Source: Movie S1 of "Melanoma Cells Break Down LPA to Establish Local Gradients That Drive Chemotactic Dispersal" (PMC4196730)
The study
The authors use direct-viewing (Insall) chambers, in which two wells are joined by a bridge that allows diffusion but not flow, to film cultured human melanoma cells and study what influences their movement.

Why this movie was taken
It is part of the basic description of the chamber assay. WM239A cells, a metastatic melanoma line, were placed only in the left well; the matching figure gives 20,000 cells. Both wells hold the same complete medium with 10% fetal bovine serum, so no gradient was applied. There is one panel, time-lapse phase contrast, with no fluorescent marker. The strip at the far left is the well that received cells and the wide middle area is the viewing bridge; the strip at the far right is presumably the other well. The printed clock runs from 0 to 73 hr over 74 frames, about 1 h apart. Scale bar 100 µm. One figure legend that reuses this movie names another melanoma line, WM1158; the movie caption says WM239A.

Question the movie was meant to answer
What do densely seeded melanoma cells do over time, and where are they found, when the medium is the same throughout the chamber?

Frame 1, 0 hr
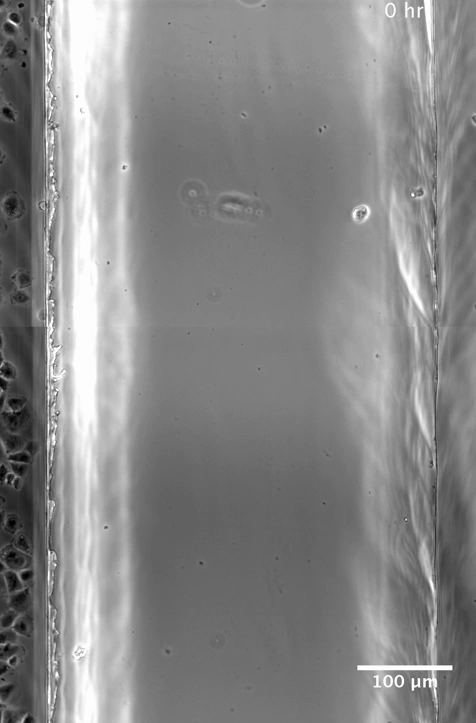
The system is a population of WM239A melanoma cells facing open territory. These adherent cells crawl by pushing out actin-driven lamellipodia at the front, gripping the substrate through integrin adhesions and contracting the rear with myosin; they also divide, so their numbers should rise over three days. Serum supplies growth factors, attachment proteins and bioactive lipids such as lysophosphatidic acid, which can drive both growth and movement. Because the medium starts out identical in both wells and the bridge permits diffusion but not flow, nothing imposed from outside tells the cells which way to go. Any outward bias would have to come from the cells: random crawling away from a crowded source, contact repulsion, division pressure, or local change of the medium through secretion or breakdown. Spreading alone will not separate these.

At 0 hr the cells have attached in the seeded well but are only starting to spread: most are compact discs or small polygons about 20-25 µm across with no clear front or tail, in contact along the lower half and sparse above. The bridge is essentially uncolonised. One rounded, phase-bright body near its far side is probably an unspread or dying stray cell, and its shape gives no sign of crawling. Invasion of the bridge has therefore not begun, and this frame is the baseline.

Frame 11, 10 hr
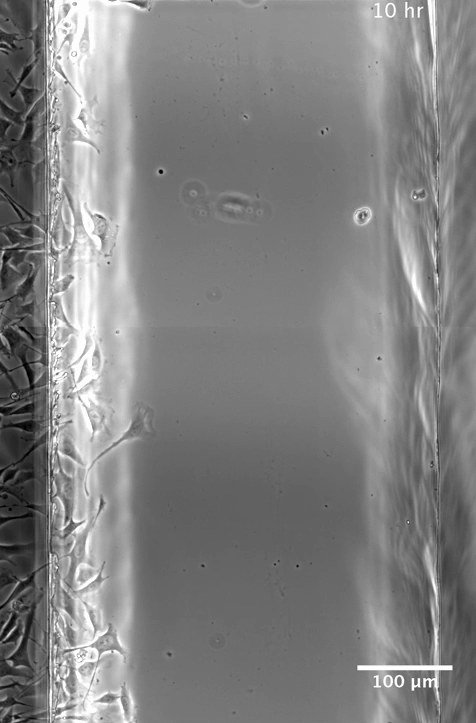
The melanoma cells have switched from settling to emigrating. By 2 hr the compact cells in the well had elongated into spindles. They also filled the sparse upper part of the visible strip, too quickly for division alone, so spreading and arrivals from deeper in the well probably contributed.

One cell crossed the edge at about 3 hr. What appears to be the same cell pushed its front about 70 µm further by 7 hr, then nearly stalled. At 10 hr it has a broad lamella facing the empty bridge and a long trailing tail, consistent with actin-driven protrusion and incomplete rear release. Others began to cross higher up by 5-6 hr, and from 7 hr they followed along the whole edge, many separately rather than as a cohesive sheet.

This outward polarity could reflect contact repulsion at a free edge or a gradient the cells make by consuming an attractant; random spread from a crowded source also remains possible. The rounded stray cell has not crawled, supporting a non-motile or dying state.

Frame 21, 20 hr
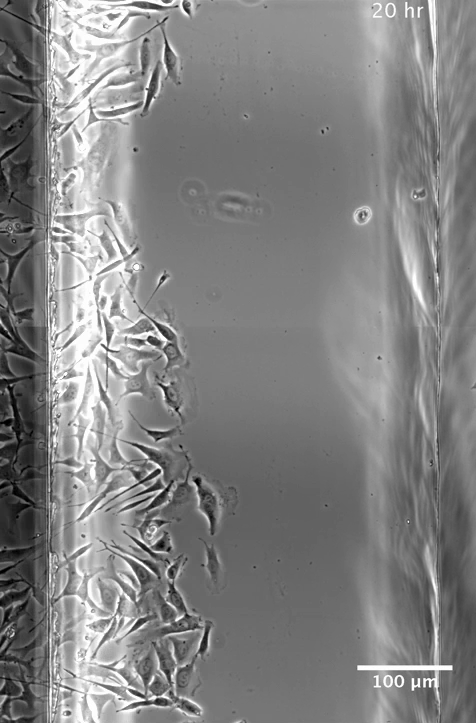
The melanoma cells have turned a scattered exit into a dense, outward-moving wave. The foremost position barely changed from 10 to 13 hr while cells filled the space behind it; the front then advanced about 85 µm by 20 hr, roughly 12 µm/h. Front cells spread thin lamellae into empty territory, even where their bodies lie along the edge, so actin protrusion is biased outward. Behind them, many spindles point along the direction of travel. Cells change neighbours and some detach, so this is a loose stream, not a sheet. A few rounded, bright cells may be dividing, but the rapid filling points mainly to immigration.

The advance resuming once cells accumulated suggests that the crowd supplies direction. It could do so by repelling cells at contact or, probably more effectively than a lone cell, by depleting a serum attractant locally. The sustained outward bias makes purely random spread less likely, though a sparse gap in the upper bridge shows that the advance is uneven.

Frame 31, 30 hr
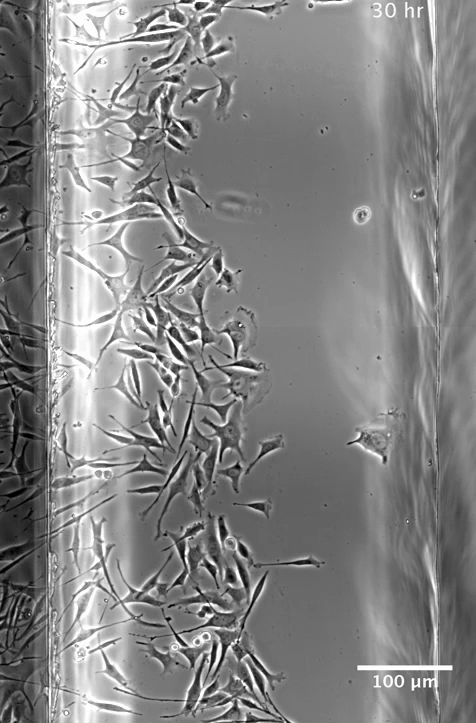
The melanoma cells now travel as a dense band that is leaving its source behind. Between 20 and 30 hr the main front gained about 70 µm, and late recruits largely filled the upper gap. Meanwhile the strip beside the well thinned, leaving the crowd concentrated near the front. Random spread or simple crowd pressure should leave density highest near the source, so this pattern favours a self-made gradient: cells probably deplete a serum attractant, and those at the front sense the steepest change. The frames do not show the attractant itself.

One leader pulled away and crawled about 175 µm, roughly 17 µm/h, its broad lamella mostly facing outward. Without neighbours touching it, ongoing contact repulsion cannot steer it; it may follow the crowd's gradient or simply persist. Its success weakens my suggestion that direction needs an adjacent crowd.

Rounded doublets within the band suggest divisions, adding cells but not explaining the thinning behind.

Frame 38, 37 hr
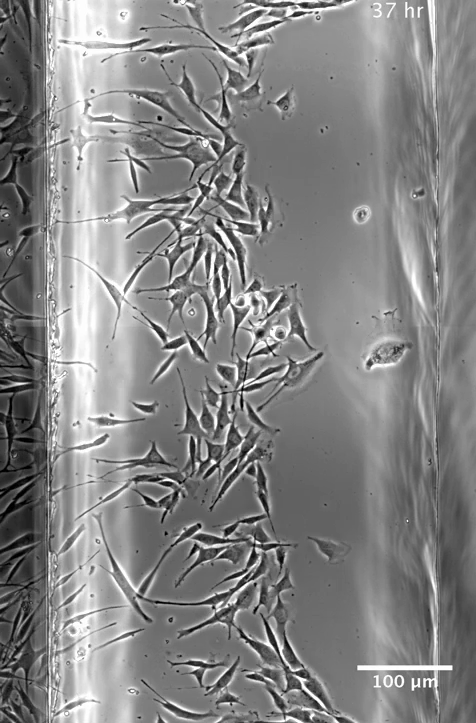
The melanoma cells keep advancing as a compact wave, and the scouts outside it lose their outward progress. In 7 hours the main front gained roughly 40 µm, about 6 µm/h, but uneven along its length: the bulge and the lowest part of the view gained most. The strip beside the well thinned further, leaving a few long-tailed stragglers, so the crowd has moved with its edge.

The far leader has run out of bridge. Its lamella reached the far edge at 33 hr and its front touched it again at 35 hr; instead of crossing, the cell pulled back and by 37 hr was crawling parallel to the edge, with a net speed of about 14 µm/h. Its outward run therefore ended where the ground ended, so this turn says little about whether a lone cell can find direction without a crowd. The nearer scouts also stalled or turned while the band closed on them, with bridge still free ahead. A lone cell probably cannot deplete enough attractant to make a steep gradient, whereas the band can, but chance turning remains possible.

Several cells rounded up just behind the tip of the bulge by 37 hr, probably for mitosis, suggesting that the wave also grows from within.

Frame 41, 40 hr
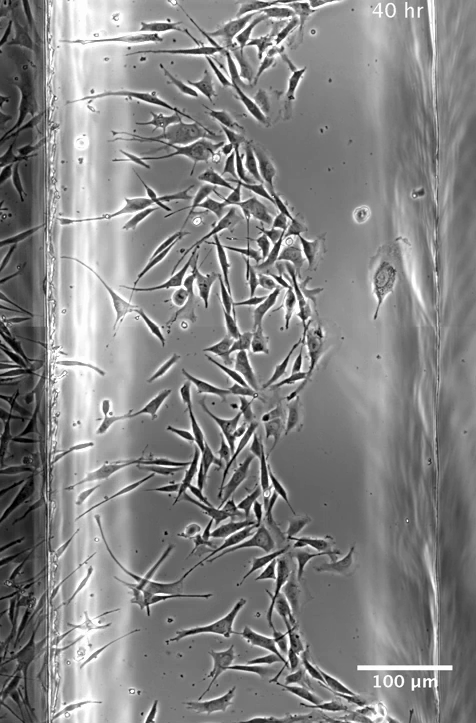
The melanoma cells are partly evening out their wave: lagging parts catch up while the tip of the middle bulge holds position. Just above the former tip, the edge gained about 60 µm in 3 hours, and the bulge became a broad arc of cells with thin lamellae facing open territory. The former tip cell now lies along this arc, still protruding outward. A self-made gradient could explain this if cells that get ahead meet less-depleted medium and a weaker directional cue, while those behind still sense a steep change. However, the chain of cells at the lower margin of the view lies about 60 µm farther out than the bulge and still gained roughly 20 µm, so being ahead does not by itself stop a group. Contact repulsion into the free space beside the bulge could also contribute.

The far leader sped up to roughly 27 µm/h, but travelled parallel to the front with its tail behind it. It keeps its motility while moving along the bridge edge it could not pass. The lower scout gained only about 20 µm as the band reached it.

The rounded cells behind the old tip formed paired bodies at 38 hr and had largely respread by 39–40 hr. This strengthens the mitosis reading: cells divide within the wave and their daughters probably rejoin it.

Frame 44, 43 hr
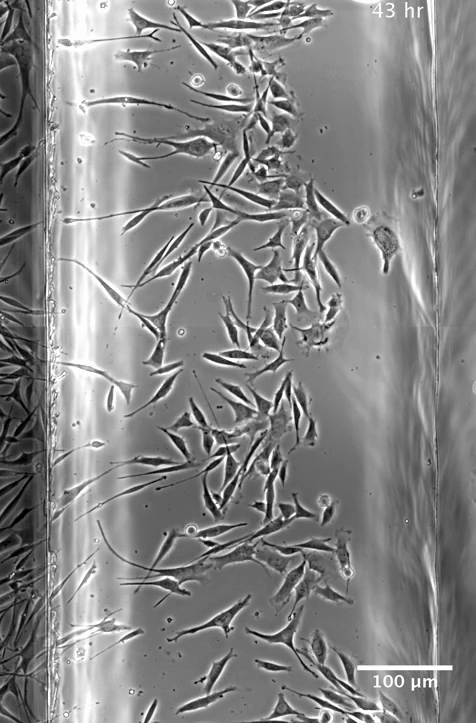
The melanoma wave is still straightening as its laggards catch up, and the band behind its edge is loosening. In 3 hours the upper flank gained about 35 µm and the upper arc roughly 25-30 µm, whereas the former tip cell barely moved and was passed by neighbours, even while holding a broad lamella toward open territory. Protrusion alone therefore does not give advance; its adhesions or rear contraction may be limiting. The lower scout has been reabsorbed as cells filled in around it.

Gaps opened behind the front as cells left without replacement, again arguing against simple crowd pressure. Local attractant depletion fits, although repulsion between neighbours could also spread the band.

The far leader slowed from about 20 to 10 µm/h or less, still crawling parallel to the edge. The band is now near enough that depletion could soon reach it, but it has not turned outward. A rounded cell inside the band became a bright doublet by 43 hr, probably dividing.

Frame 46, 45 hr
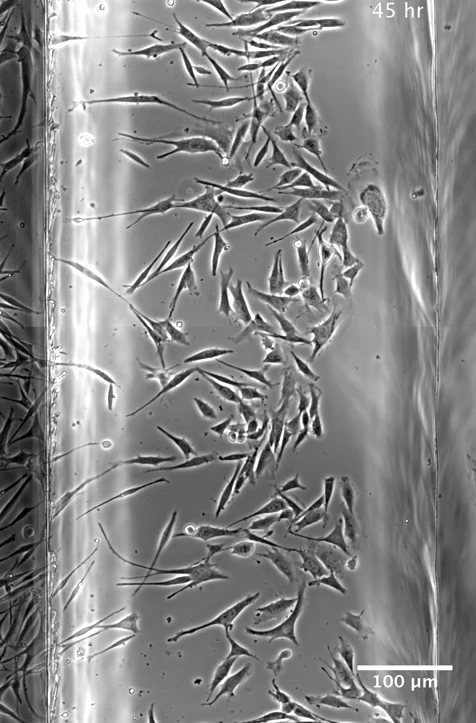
The melanoma wave has caught up with its lost leader, yet the leader has not resumed outward travel. It sped up again to about 20 µm/h and crawled along the front with a slight drift back toward the band, its broad ragged lamella now almost at the nearest front cells. Arrival of the crowd alone therefore has not reoriented it. It may be insensitive to the cue, or persistent polarity may override it. With no visible turn away, repulsion gets no support here either, though contact is only beginning.

The upper flank and upper arc each gained roughly 20 µm in 2 hours, so both are moving and the front is no longer simply straightening. The middle gained little, and a cleft opened between it and the lower group, as expected of a loose stream without strong junctions.

Near the top, one rounded cell became a doublet at 44 hr and had lost that shape by 45 hr; another doublet appeared in the mid-band. These are probable divisions, replenishing the wave as it thins behind.

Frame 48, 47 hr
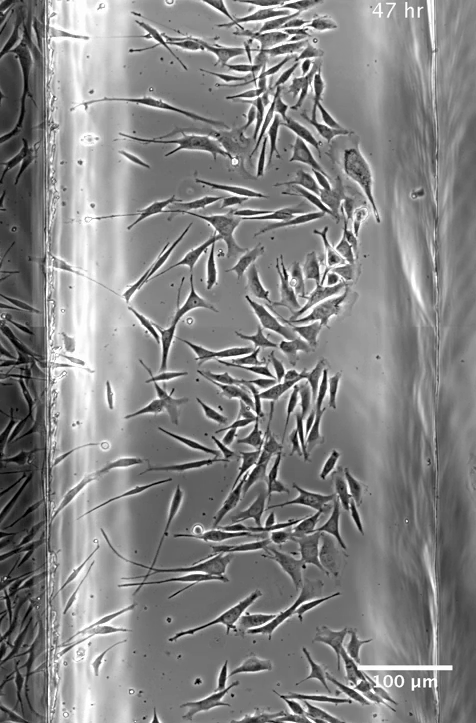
The lost leader has rejoined the melanoma wave by travelling to it rather than outward. It crawled about 45 µm in 2 hours, still along the front with a slight inward drift. By 47 hr its lamella meets the upper front cells, while its tail remains stretched behind. It shows no recoil, so contact repulsion again lacks support here. Either it finds no outward cue ahead of the band, or its persistent polarity happened to carry it back.

The upper flank and the middle each gained roughly 20-25 µm, but the bulge barely advanced despite broad lamellae facing open territory, and the still more advanced chain at the lower margin of the view fell back somewhat. Laggards are therefore still catching up, which fits a self-made gradient that weakens for cells too far ahead. A cell from the lower group appears to have moved into the cleft below the middle, beginning to close it.

In the lower group, a rounded cell became a bright doublet at 46 hr and lost that shape by 47 hr; the earlier mid-band doublet also respread. Probable divisions thus continue to supply the wave.

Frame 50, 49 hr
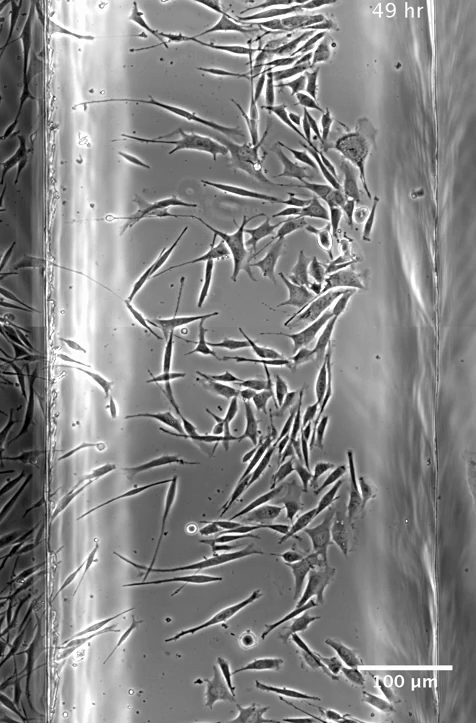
The melanoma wave still creeps outward while reclaiming its lost leader, and contact may now be shaping that cell. The leader slowed to roughly 10 µm/h along the front. At 48 hr its lamella fanned around most of its leading end; by 49 hr it had shrunk on the side touching the band and persisted toward open territory. A neighbouring spindle that touched the leader at 48 hr had apparently withdrawn and turned by 49 hr. This softens my claim that repulsion lacks support: local contact inhibition of protrusion now looks plausible, though it has not yet driven the leader outward.

The bulge and the lower group's edge each gained about 15 µm, whereas the uppermost edge barely moved. Elongated cells now line the cleft below the bulge, largely bridging it, while gaps behind the bulge widen, still arguing against crowd pressure.

A rounded pair in the lower group at 48 hr had respread by 49 hr, and a cell trailing it rounded up in place, probably entering mitosis.

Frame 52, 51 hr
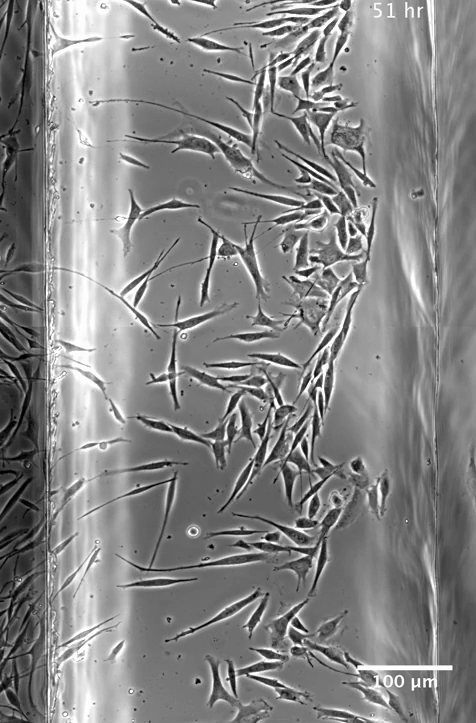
The melanoma wave is absorbing its former leader while neighbours draw level, and most of the progress comes from the flanks and the lower group rather than the bulge. The leader shifted only about 10 µm along the front in 2 hours, its lamella now shorter and blunter on the outward side. The upper flank beside it gained roughly 20-25 µm. This weakens my suggestion that contact would help send it outward: it has slowed without reorienting.

The bulge stayed almost still, and a spindle there now lies stretched along the edge; spindles in the middle are aligned the same way. Such cells may be guided by neighbours instead of the outward cue. Because unused serum in the far well should steepen a depletion gradient nearby, this stall is not simply explained by that model.

The lower group's tip gained about 15-20 µm and now lies beyond the bulge, so cells well ahead can still move outward. The trailing cell that had rounded became a bright doublet at 50 hr and had lost that shape by 51 hr, supporting the mitosis reading.

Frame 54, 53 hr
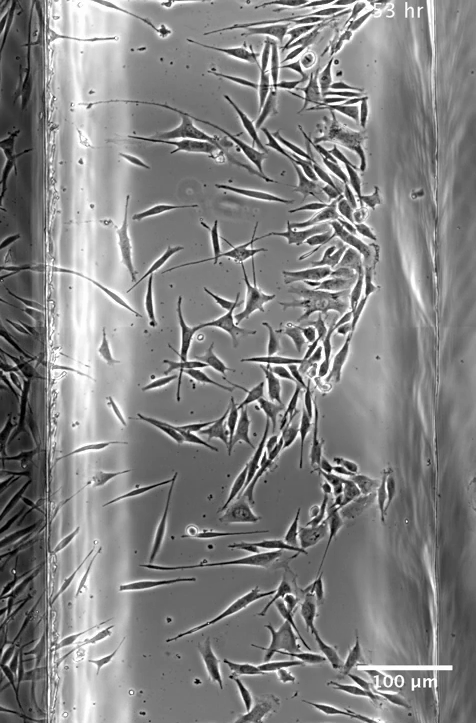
The melanoma wave is sorting into an ordered front and a disordered rear. Within the bulge, cells that were irregularly arranged at 51 hr have by 53 hr become a palisade of nearly parallel cells, their long axes roughly along the outward direction, behind a rim of spindles lying along the edge. Farther back, sparse cells are branched or point in mixed directions. That contrast fits a steep attractant gradient at the front and a flat, depleted zone behind, although crowding alone can also align spindle-shaped cells.

The flank below the bulge gained roughly 15-20 µm and the top edge about 25 µm, while the bulge and the leading spindle of the lower group barely moved. Laggards are again closing up. The former leader is nearly stationary, and its neighbours have drawn level.

Bright rounded bodies in the lower group at 52 hr had mostly flattened into a tight cluster by 53 hr, and another cell rounded up near the top, so probable divisions continue to feed the wave.

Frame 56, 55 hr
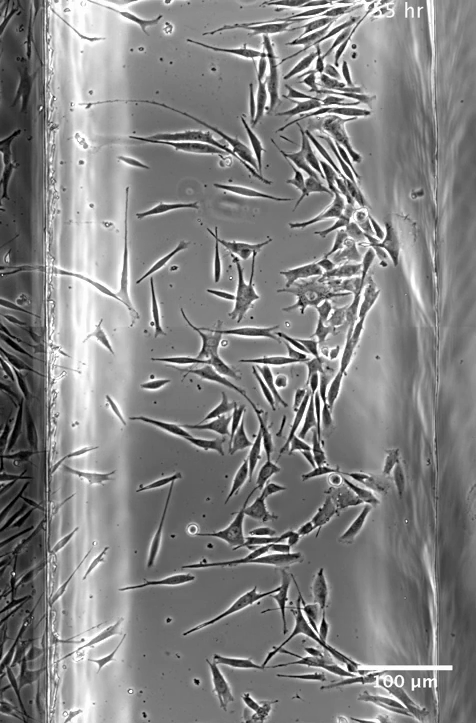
The melanoma wave's long-stalled bulge is pushing out again, mainly through one cell on its shoulder. That cell broke past the rim at 54 hr and by 55 hr its body lay about 15 µm beyond the old edge, with a thin lamella fanned farther into open territory. The rim spindles just below stay stretched along the edge, so an outward cue, if present, steers only some front cells. The lower margin of the view, already farther out, also gained about 15 µm.

The palisade behind has already broken into flattened, overlapping, branched cells. I therefore overread its alignment at 53 hr: it was a transient arrangement and weak evidence for a steep gradient.

The lower cluster has spread into a chain, with two cells now detached ahead, as expected of weakly adhesive cells. Several cells behind the band barely shifted, consistent with little directional cue there, though low motility alone would suffice. The rounded cell near the top became a doublet at 54 hr and respread by 55 hr, probably completing division.

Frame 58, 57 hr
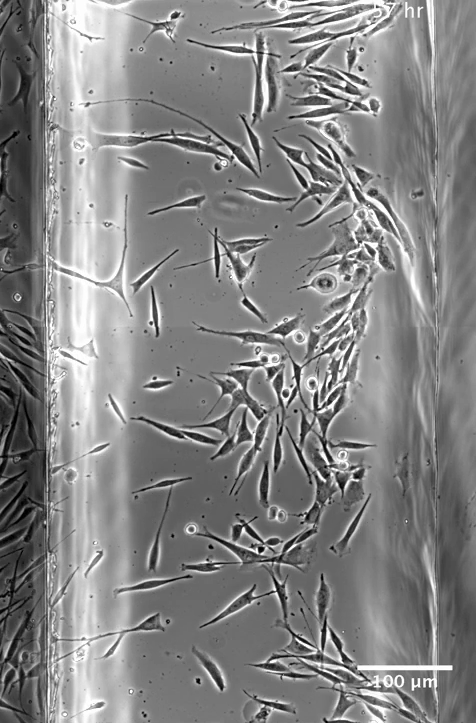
The melanoma wave is advancing along its flanks while cells divide inside it, and a cell that got ahead has turned back. Around the shoulder of the bulge, spindles now slide obliquely past the former tip, extending the edge by roughly 15-20 µm. Below, the long rim spindles have given way by 56 hr to many shorter cells slanted across the edge, and the lower part of this flank gained about 20 µm. Their edge-parallel alignment was therefore transient.

Of the two cells detached ahead of the lower group, one apparently elongated and crawled about 50 µm inward to reach the band by 57 hr, while the other stayed out, thinly spread. This again fits weak outward guidance beyond the band, though chance turning cannot be excluded.

A broadly spread mid-band cell retracted into a sphere with a residual tail, probably entering mitosis. Several bright doublets nearby suggest many divisions, supplying new cells without evidently driving the advance. Sparse cells behind mostly reshaped with little net outward movement.

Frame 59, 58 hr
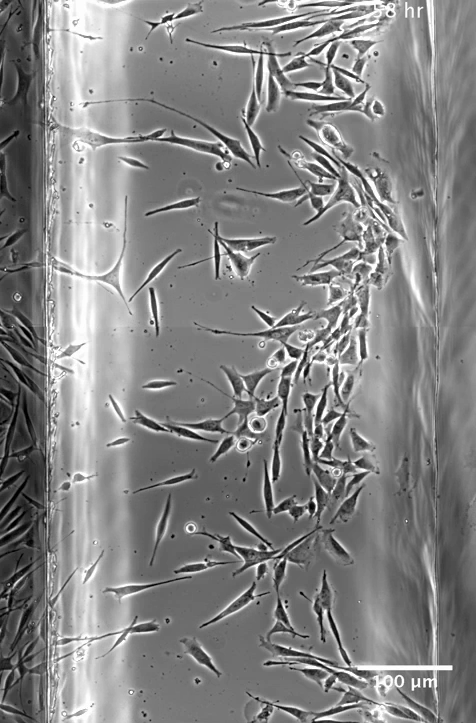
The melanoma wave is renewing its cells more than advancing this hour, while its lower margin becomes the first part of the band to touch the bridge's far edge. There the leading spindle gained about 10 µm and its tip now lies on the edge. Elsewhere the front gained at most about 10 µm below the bulge and almost nothing otherwise.

The mid-band cell that had rolled into a sphere at 57 hr is gone by 58 hr, with two spreading cells in its place, which supports the mitosis reading. In the trailing cluster, two formerly spread cells have rounded up and probably are entering division. A lobed, bubbly body nearby may instead be a dying, blebbing cell.

Behind the front, a gap opened as trailing cells lined up end to end while the outer rank stayed packed, as expected of weakly adhesive cells. In the lower group, an outward-pointing spindle appears to have become a shorter, broader cell with its front hardly moved: probably rear contraction without net advance. Parallel spindles near the top became branched, again showing that alignment is transient. Sparse cells farther back hardly moved.

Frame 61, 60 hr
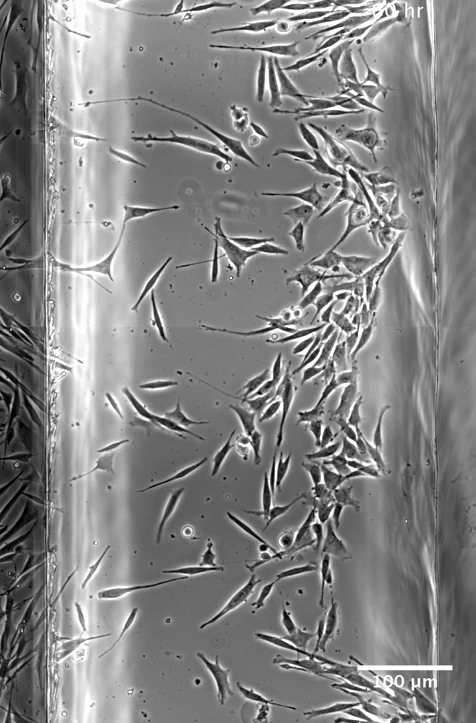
The melanoma wave is nearly stalled at its bulge while its lower margin starts to cross and cells behind keep dividing, so renewal and advance remain uncoupled. The bulge tip hardly moved in 2 hours; the flank below it and the lower group's edge each gained only about 10 µm. At the lower margin of the view, cells now press against the far edge and one process extends about 10 µm past it.

At 59 hr a rounded cell in the lower group showed a dark central bar, probably a metaphase plate, and by 60 hr spread cells occupied its place. Another rounded cell on the band's inner side became a doublet. Not all rounding need be mitosis: behind the upper flank, a spindle-shaped cell apparently rounded up by 59 hr and was a bubbly, lobed body by 60 hr, which could be death or a blebbing division.

Far behind, one spindle crawled about 25 µm back toward the source well, while a long-tailed straggler appears to have released its rear without moving its front forward. These rear cells can therefore still move but lack outward bias, which fits an attractant-depleted zone with little gradient, though random persistence would suffice.

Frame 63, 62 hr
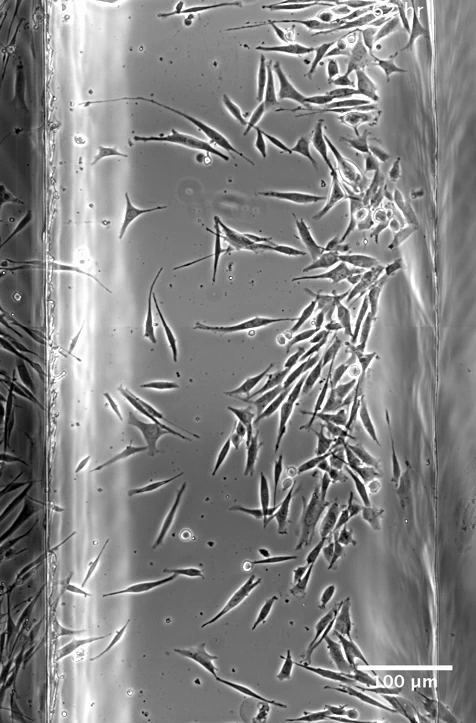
Divisions are renewing the melanoma wave while it spreads slowly, and one apparent death now looks like mitosis. The lobed body behind the upper flank broke into several spreading bodies by 61 hr, and small separate spindles occupy its place at 62 hr; this corrects my leaning towards death there and favours a blebbing division. A second bubbly body on the band's inner side similarly became a doublet and then respread. Rounded cells persist inside the bulge, which gained only about 10 µm.

One lower-flank spindle has detached and crawled roughly 35-40 µm, mostly along the front, reaching open territory with a broad lamella. Leaving the band thus again does not ensure outward travel. At the lower margin of the view, by contrast, a leading cell now extends about 25 µm past the bridge's far edge, so that edge can be crossed.

Behind, a trailing cell released its long, thin tail between 61 and 62 hr. Near the source, two cells joined by a process separated, one withdrawing towards the well, as expected if outward guidance is weak there.

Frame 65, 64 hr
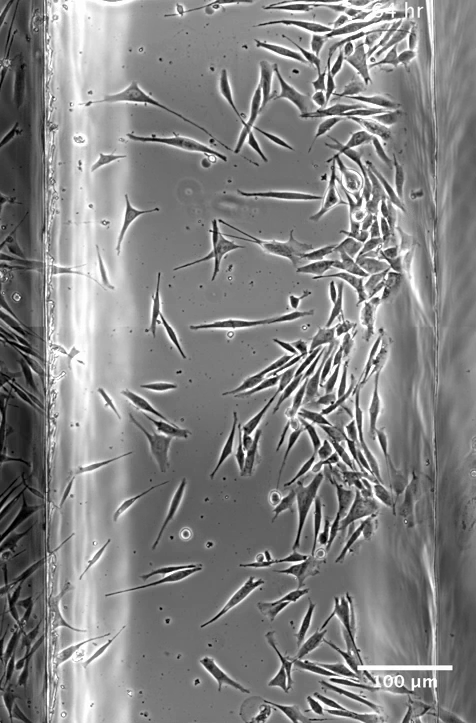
The melanoma wave is advancing unevenly while a cell well behind it reverses. That long-tailed straggler moved its body roughly 100 µm toward the source in 2 hours, and a broad region formed along what had been its tail. A thin process in the rear can thus become the new front, so it does not reliably indicate travel direction. Nearer the band, one member of a touching pair crawled about 40 µm outward to the back of the bulge, leaving its partner behind. This contrast fits an outward cue that weakens with distance behind the wave, but two cells cannot rule out chance.

The upper flank gained about 20 µm and the middle 10-15 µm, whereas the bulge stayed nearly still. A cleft opened below it. The lower flank reached the detached spindle, which shortened its tail but gained little outward ground.

Most rounded cells in the bulge had respread, leaving small, packed cells: probable divisions raise density without pushing the front forward.

